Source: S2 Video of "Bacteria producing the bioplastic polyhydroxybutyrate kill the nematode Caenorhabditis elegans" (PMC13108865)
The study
The authors feed the nematode Caenorhabditis elegans different bacteria, with or without added metabolites, and test how bacteria that make the storage polymer polyhydroxybutyrate (PHB) affect the animal's physiology.

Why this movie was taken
It is the PHB-producing diet condition of a set of four, wild-type or nuc-1 mutant worms on Comamonas with or without PHB production. A wild-type young adult, raised on E. coli OP50, was moved as an L4 larva to Comamonas with 75 mM lactate for about 18-24 h, then filmed moving freely on a thin lawn of the same bacteria. Grey is brightfield (infrared light); green is GCaMP6, a calcium sensor expressed in the intestine from the ges-1 promoter, brighter when calcium rises. The sensor is absent from the pharynx, which the authors used to find the anterior end. Single panel. Recordings were made at 15 frames per second for 5 min; the playback speed and the portion shown are not stated. No clock or scale bar is visible in the frames supplied.

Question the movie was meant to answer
What does intestinal calcium do over time and along the intestine in a worm on this diet?

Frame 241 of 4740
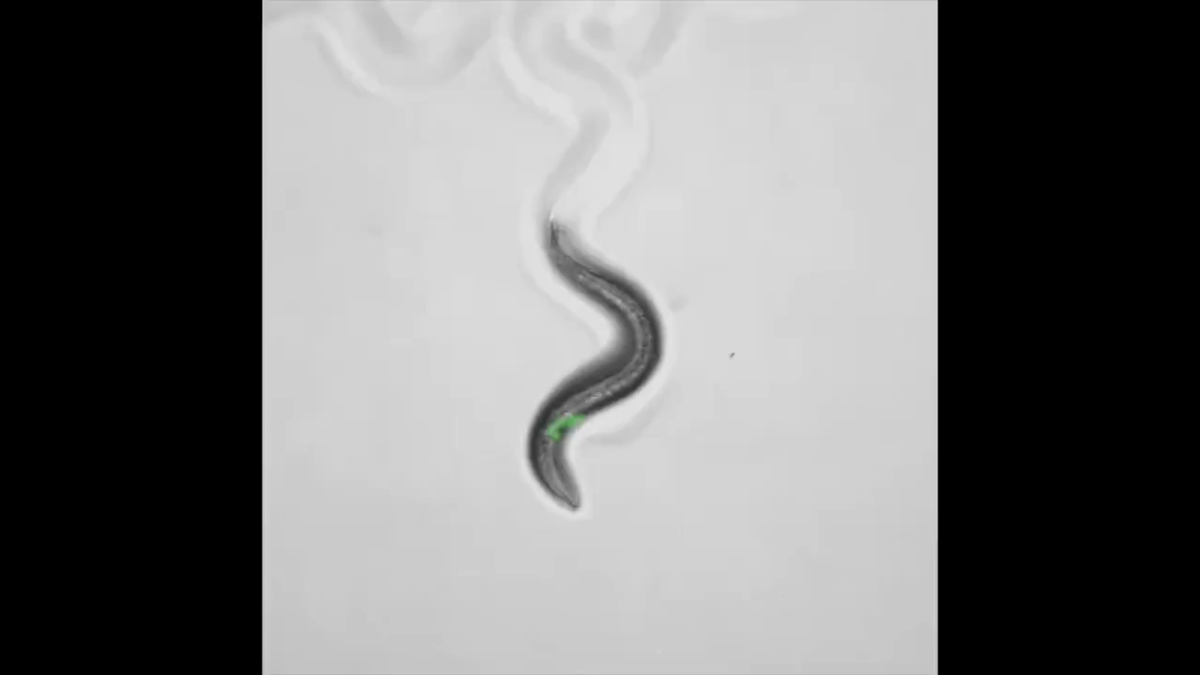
The intestine of *C. elegans* is a single tube of 20 epithelial cells running from the pharynx to the rectum. It digests bacteria, stores nutrients and acts as a pacemaker. In well-fed worms on standard food, IP3 receptors release calcium roughly every 45-50 s, starting in the posterior cells. Gap junctions help carry the rise forward as a wave that times the muscle contractions of defecation. This movie asks whether gut cells keep that rhythm and direction in a wild-type worm on PHB-producing Comamonas, or whether calcium behaves differently in time or place.

The worm is crawling, with its body thrown into a sinusoidal bend. Fresh tracks in the lawn lead to its slender tail, so the blunter leading end is probably the head. The unlabelled stretch behind that tip fits the pharynx, which lacks the sensor. GCaMP6 is bright only just behind it, so calcium appears high in the most anterior intestinal cells, probably the first rings, while the mid and posterior gut stay below visible signal.

One frame cannot separate the end of a forward-travelling wave from a local event or a lasting anterior elevation. Stronger sensor expression there could also contribute, so timing must decide.

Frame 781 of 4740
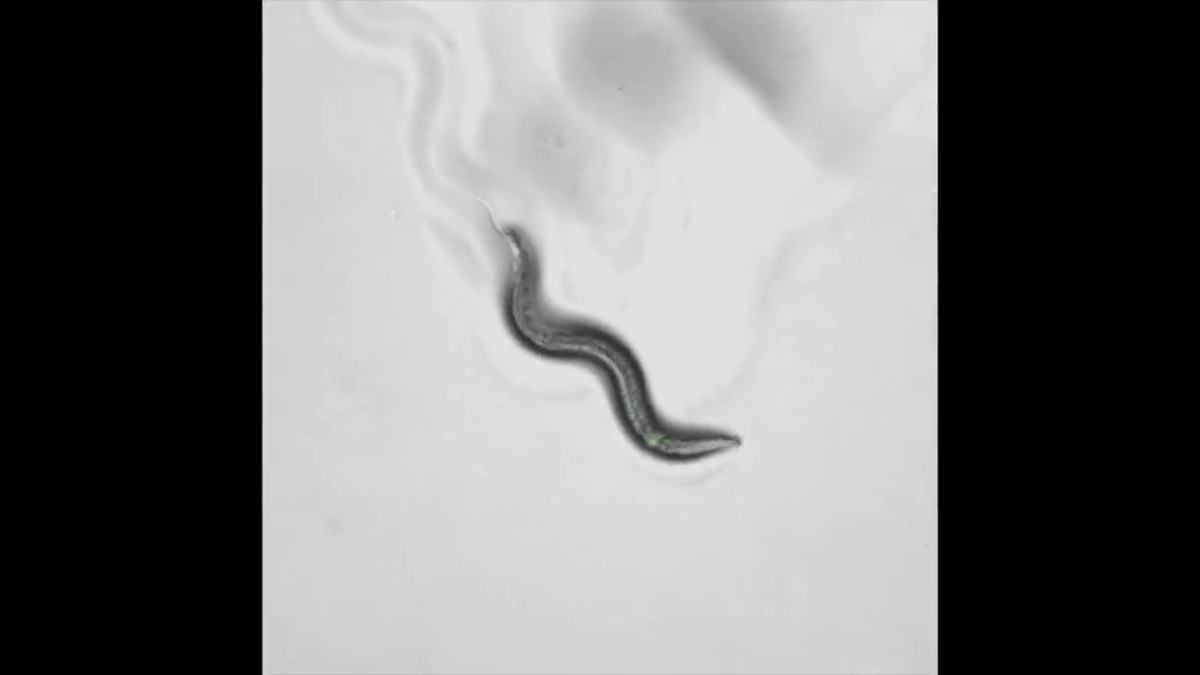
The intestine fires a calcium transient that involves both ends of the tube, and the anterior cells lead it. GCaMP6 first sinks to a faint patch behind the pharynx. The foremost cells then brighten from about frame 449 and the anterior-mid cells from 457, while the posterior stays dark until the cells nearest the rectum light at 497. The posterior band fills forward by 505 and both ends peak near 521-529. The anterior lead is about 48 frames, or 3 s if frames match the recording rate.

This is not the posterior-first wave described in well-fed worms. IP3-receptor release probably began in the anterior, but the centre stays dim, so whether gap junctions carried it back or the hind cells fired on their own clock is open. The body shortens by about 6% just after the posterior rise, as a posterior body contraction would.

The anterior-mid cells clear first, then the posterior by about 650, with the foremost cells last. Cells just behind the foremost ones relight weakly around 641-740, probably a local secondary release, before only a trace remains. One full event cannot establish a rhythm.

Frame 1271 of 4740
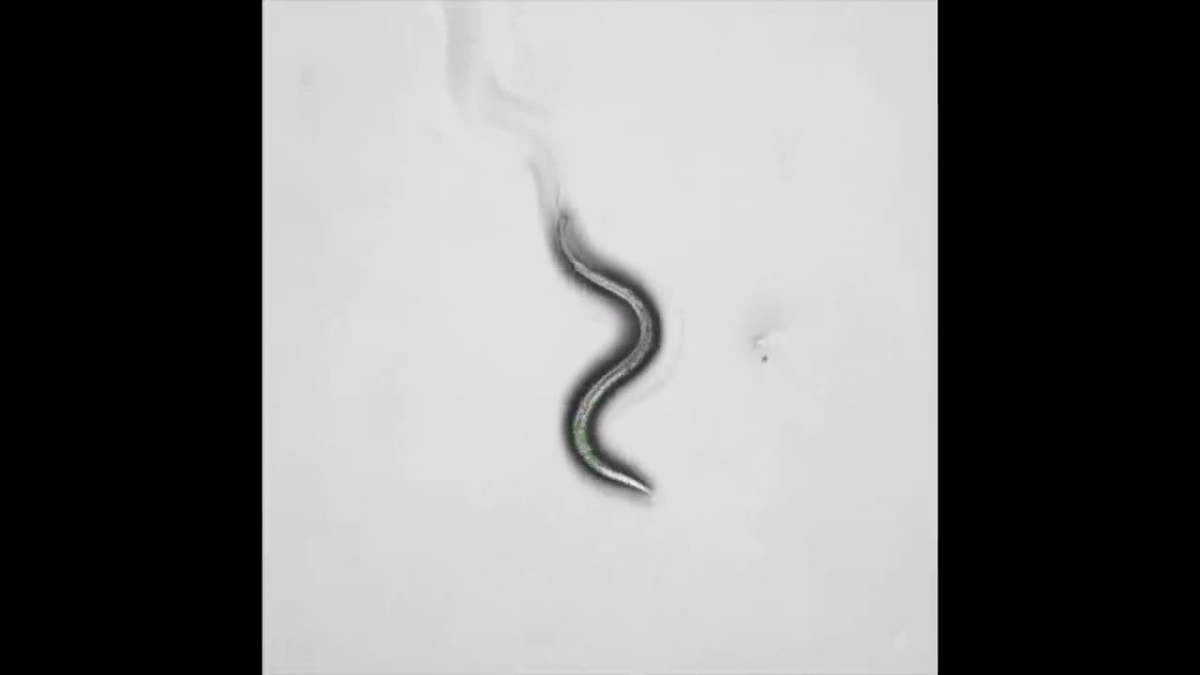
The anterior intestine fires again, but this time the posterior cells stay dark throughout. After a quiet spell with only a faint patch behind the pharynx, GCaMP6 flares from about frame 881 and is clear by 944, strongest in cells slightly behind the foremost ones. The foremost cells brighten by 1026, are the last still bright at 1108, and fade to a trace by 1189. The signal thus shifts forward over a short stretch.

This is probably a locally started IP3-receptor release passed forward through gap junctions. It lasts about 225 frames, some 15 s if frames match the recording rate, far longer than the steep phase of the full transient, and the body does not shorten as it did then. Anterior cells therefore do not need a strong posterior trigger each time, and frame 241's glow could equally have been an anterior-only event.

Faint signal now spreads through several anterior cells, perhaps starting another rise. The onset is too weak to call.

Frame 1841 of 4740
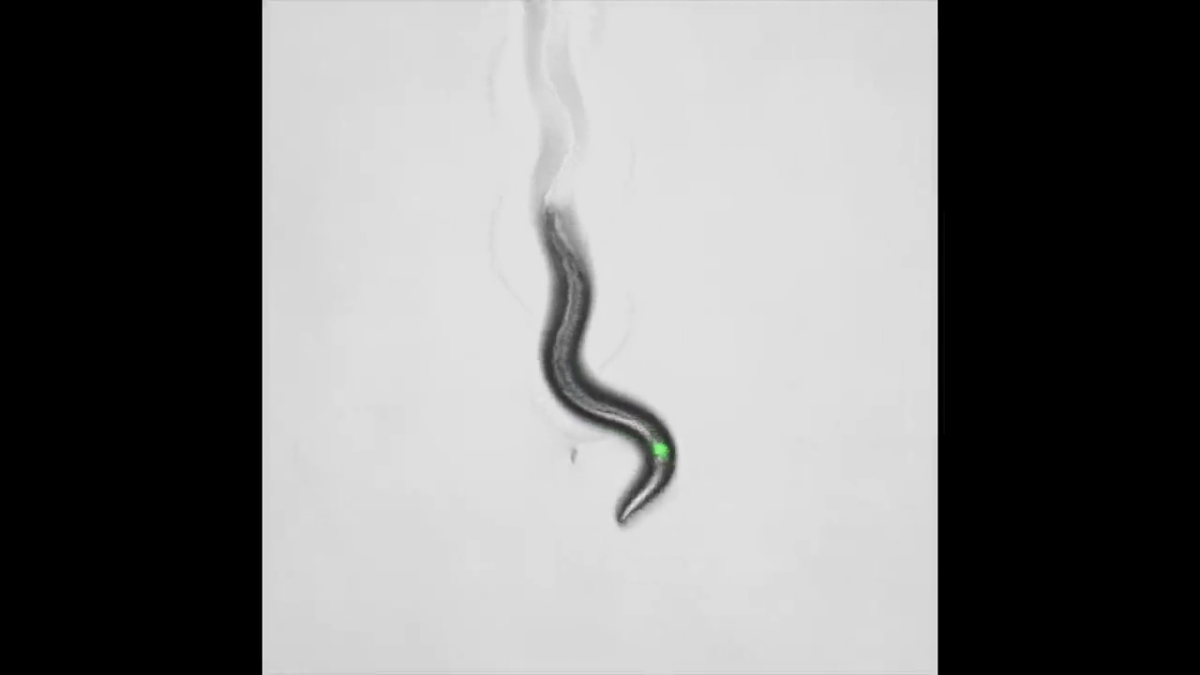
The intestine repeats its two-ended calcium transient, again anterior first, then begins another anterior-only flare, so the two event types have now alternated twice. The faint anterior signal at 1271 does build: the foremost cells brighten through 1281-1297 and the anterior-mid cells by 1305, with the posterior still dark. At 1313 the posterior lights, strongest near the rectum, and both ends peak near 1337. The foremost cells lead by about 40 frames, or 2.7 s if frames match the recording rate, while the anterior-mid cells lead by only about 0.5 s. IP3-receptor release therefore probably starts at the front, but fast posterior recruitment across a dim centre could also reflect a second site.

The anterior-mid cells clear first, then the hind cells by 1433, the front of the posterior zone by 1465 and the foremost cells last. After near-silence at 1556, several anterior cells light around 1689-1761; now only the foremost cells are bright, repeating the earlier short forward shift. No posterior rise accompanies it, so a partly independent anterior initiation site is likelier. The two full events are about 808 frames apart, or 54 s, close to the standard rhythm.

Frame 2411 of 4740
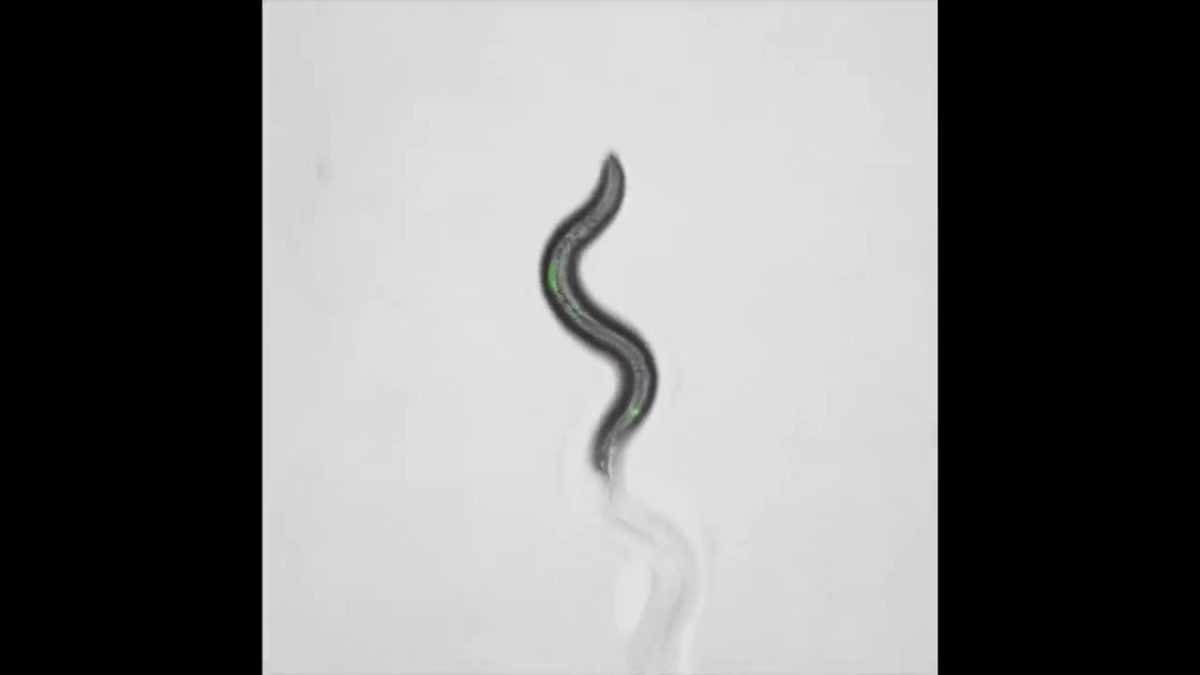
The intestine completes another anterior-led two-ended transient, recovers, and then shows a weak rise that appears in the posterior first. The flare in the foremost cells at 1841 never switches off: it brightens slowly, spreads to the anterior-mid cells from 1905, and only at 1937 do the cells nearest the rectum light. The whole posterior band is bright by 1945. The anterior flare was thus the prelude to this full event, which suggests that local IP3-receptor release can linger in the front cells before the rest of the gut fires. The body shortens by about 8% within the next 2 s, probably the posterior body contraction.

The posterior fades to streaks by 2031 and the foremost cells by about 2150, leaving near-silence at 2221. A small posterior spot then appears at about 2313, and anterior-mid cells join by 2345. That order fits a forward wave relayed through gap junctions, but the spot is so restricted that two separately timed sites remain possible.

The steep posterior rise came about 630 frames after the previous one, or 42 s if frames match the recording rate.

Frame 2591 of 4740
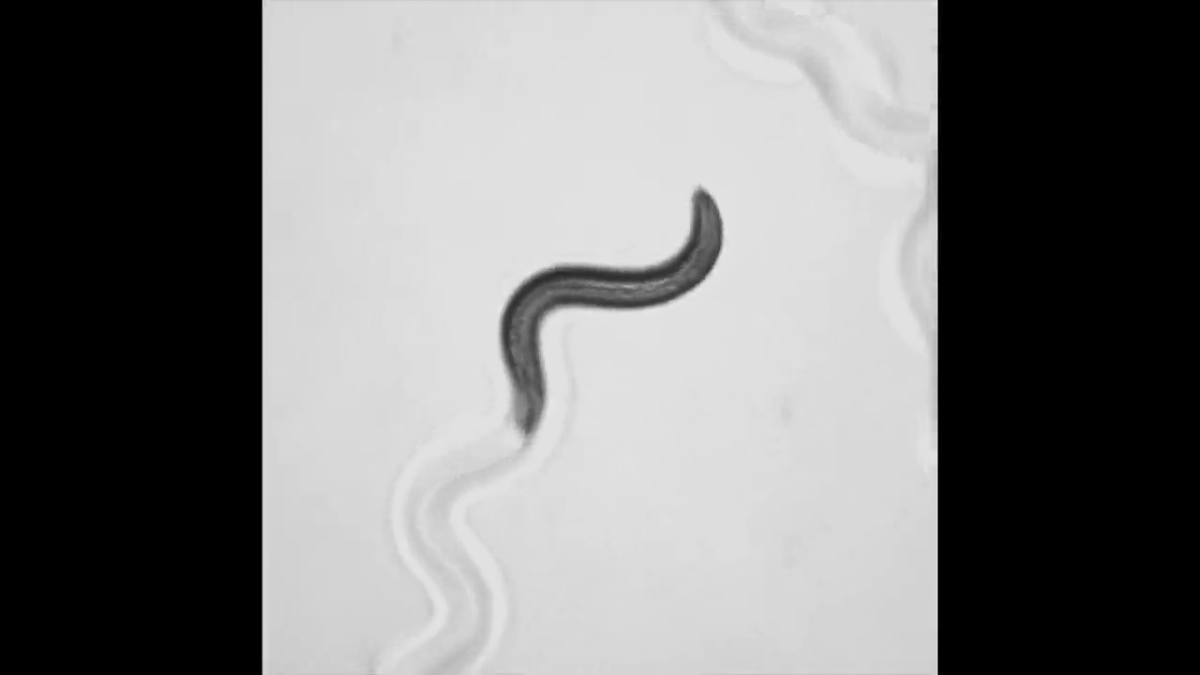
The intestine's weak rise dies out without becoming a strong two-ended transient, and the whole tube falls silent. GCaMP6 reaches the foremost cells by frame 2441, after the cells just behind them had lit at 2411, so the short forward shift seen in earlier flares recurs. Anterior signal fades after 2471 and is nearly gone at 2531.

The posterior cells do not simply lead this event. Their small spot dims by 2471, then is bright again at 2531, with a fainter one nearer the rectum, while the anterior is going dark; nothing follows anteriorly by 2591. This weakens the last note's single forward wave and favours two loosely coupled sites. Probably IP3-receptor release stayed too small or local to recruit neighbours through gap junctions, although body rotation or focus could alter so small a spot.

Even the faint patch behind the pharynx has vanished, so it was not a constant baseline and probably included residual calcium activity.

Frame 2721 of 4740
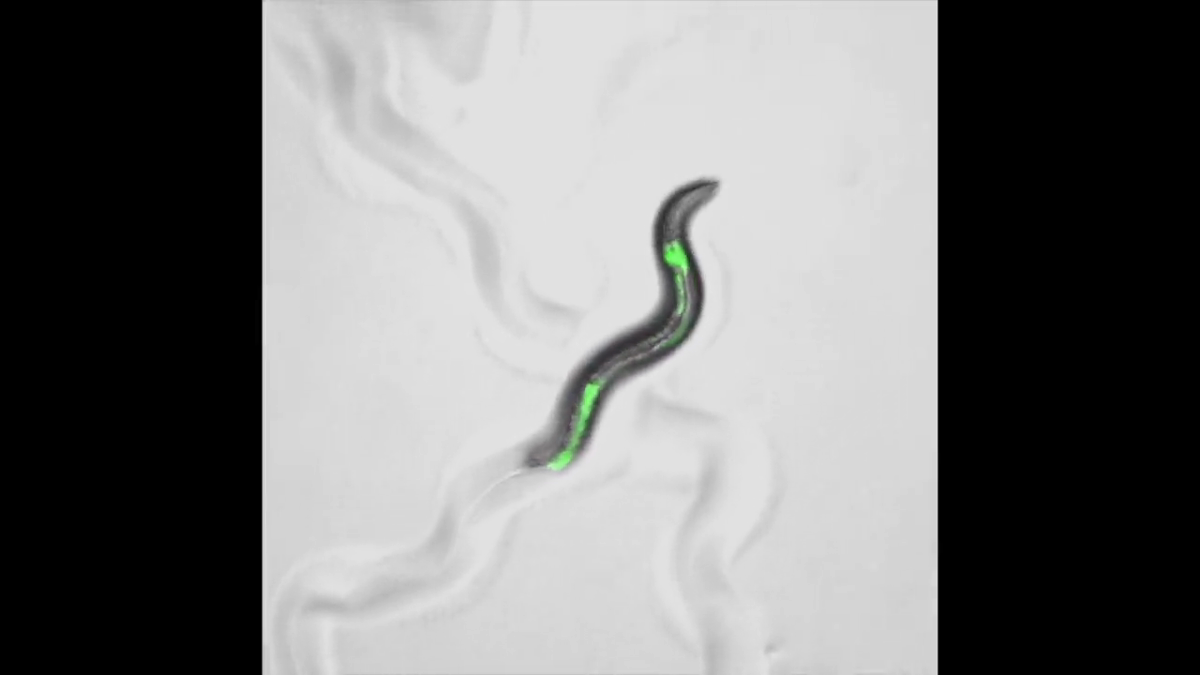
The intestine leaves its silence by firing a strong two-ended transient, and this time the posterior rises most steeply while the foremost cells join last. The tube is nearly dark at frame 2657, with only hints of signal near the rectum and in the anterior-mid gut. By 2665 the posterior is bright, strongest near the rectum, and the anterior-mid cells have lit, but the foremost cells are still dark. They light at 2673 and peak at about 2697. Posterior and anterior-mid cells thus start within about 0.5 s of each other if frames match the recording rate, and the foremost cells follow 0.5-1 s later. That reverses the anterior lead of the three earlier full events and fits fast IP3-receptor release relayed forward through gap junctions, although the central gut again stays dim, so two sites firing almost together remain possible. The body shortens by about 4% as the posterior lights, probably the posterior body contraction.

By 2721 the anterior-mid signal is fading and the posterior band is thinner, so pumps are probably starting to clear calcium, while the foremost cells stay bright.

Full events now average about 720 frames apart, or 48 s, close to the standard rhythm, with single intervals of 42-54 s. The preceding weak rise may have been an abortive release between main beats.

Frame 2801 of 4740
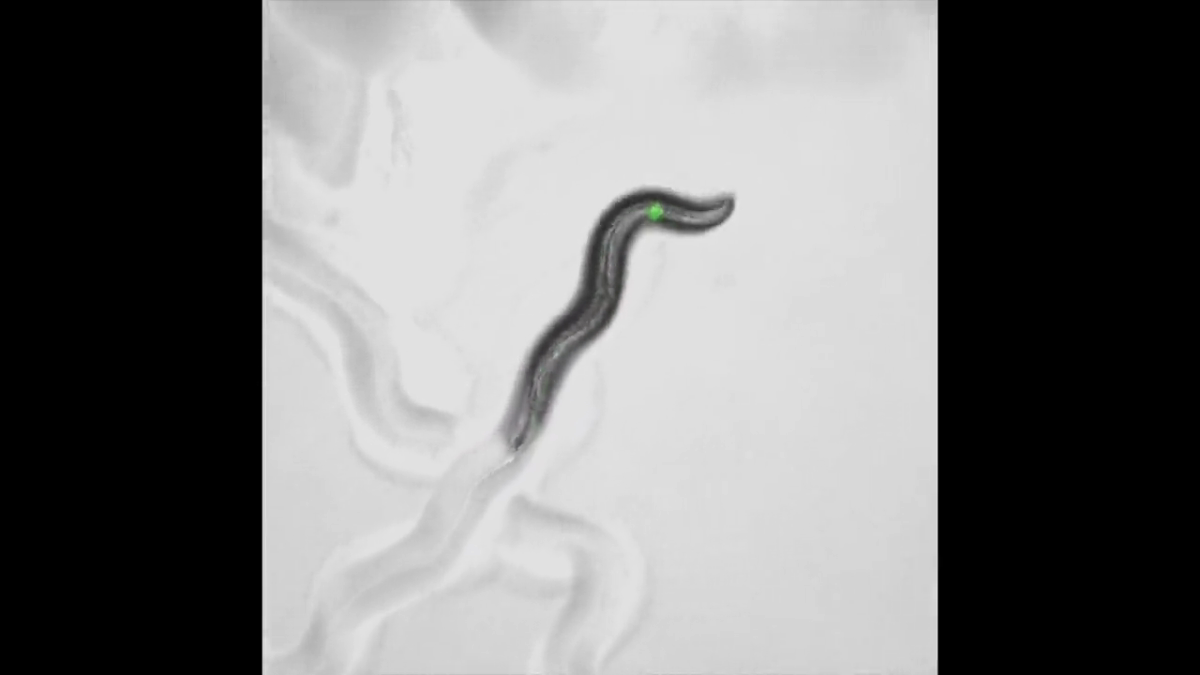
The intestine is now clearing its calcium, far more slowly than it rose and not in a simple tail-to-head order. Anterior-mid cells dim first, to faint streaks by frame 2734. The posterior band then thins, falling to half near the rectum by about 2721 and at its forward edge by about 2737, and breaks by 2748 into a patch at each of those places; both are almost gone by 2801. Only a small, dimming spot remains in the foremost cells, which reach half only at about 2769.

The foremost cells lit 8-16 frames after the posterior, yet they outlast it by 30-50 frames at half level and by about 70 near the end. A travelling wave's delay is therefore too short to explain their persistence. They probably release calcium for longer, pump it back into the ER more slowly, or carry more sensor, so a given level stays visible longer.

Recovery order is thus weak evidence for wave direction. The stereotyped late anterior glow also means such a glow alone need not be a separate event.

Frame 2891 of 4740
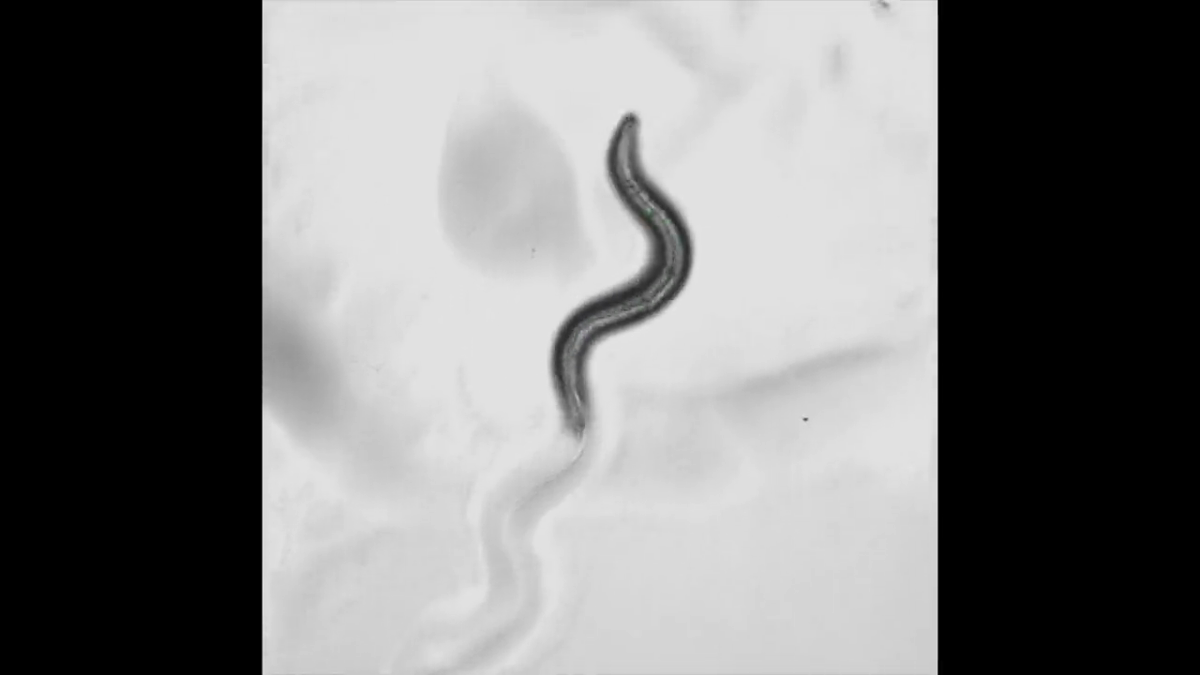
The intestine finishes recovering and enters its quiet phase. Signal in the foremost cells shrinks steadily from frame 2801, is weak by 2831, and is only a trace at 2891, while the posterior cells stay essentially dark apart from a faint glint near the rectum at 2816. The foremost cells therefore take about 150-170 frames to clear, roughly 10-11 s if frames match the recording rate, against a rise of about 2 s there and about 1 s in the posterior. That asymmetry fits a brief, self-amplifying IP3-receptor release followed by slower pumping back into the ER.

Very faint flecks dot the anterior-mid gut between 2846 and 2876 but never build, so they are probably residual calcium or small local releases, if not noise. The worm keeps bending and crawling as the signal falls, so body bending alone does not evoke these transients.

Earlier mid-cycle anterior flares were seen about 380-475 frames after a full event; a new one near 3060-3150 would support a recurring secondary release.

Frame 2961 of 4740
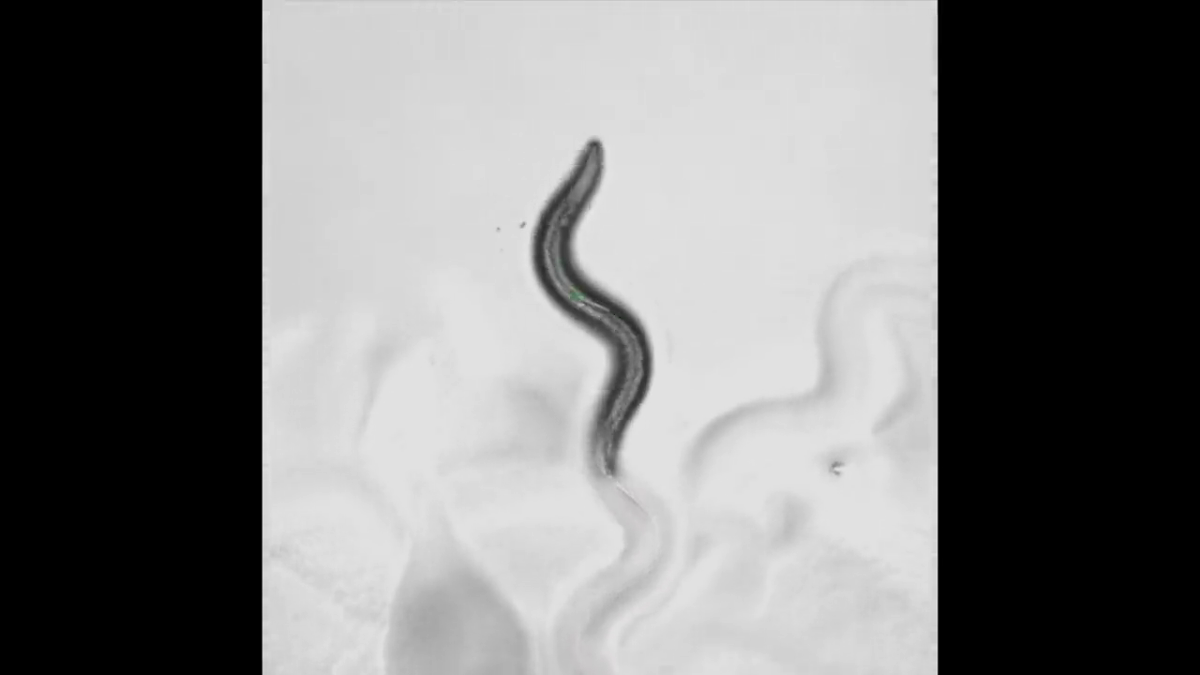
The intestine stays in its quiet phase for most of this interval, then shows one small, local calcium rise near mid-body. Faint GCaMP6 flecks in the anterior and anterior-mid cells persist to about frame 2914 and are essentially gone by 2938-2949, so those cells have probably finished pumping calcium back into the ER. Both the foremost and the posterior cells are dark.

At 2961 a compact patch appears a little ahead of mid-body, within 8-12 frames, or under 1 s at the recording rate. It lies about 45% of the way from head to tail, at the rear edge of the anterior-mid stretch that lights in full events, where the weak rise of about 2345 also began its anterior part. It is not in the dim central stretch just behind, so it says nothing about why that stretch stays dark. It is probably a small IP3-receptor release that has not recruited neighbours through gap junctions; recurrence at this place hints at a readily excitable cell.

It comes about 283 frames after the full event seen at 2678, earlier than the 3060-3150 window I proposed, so it does not yet count as the recurring anterior flare.

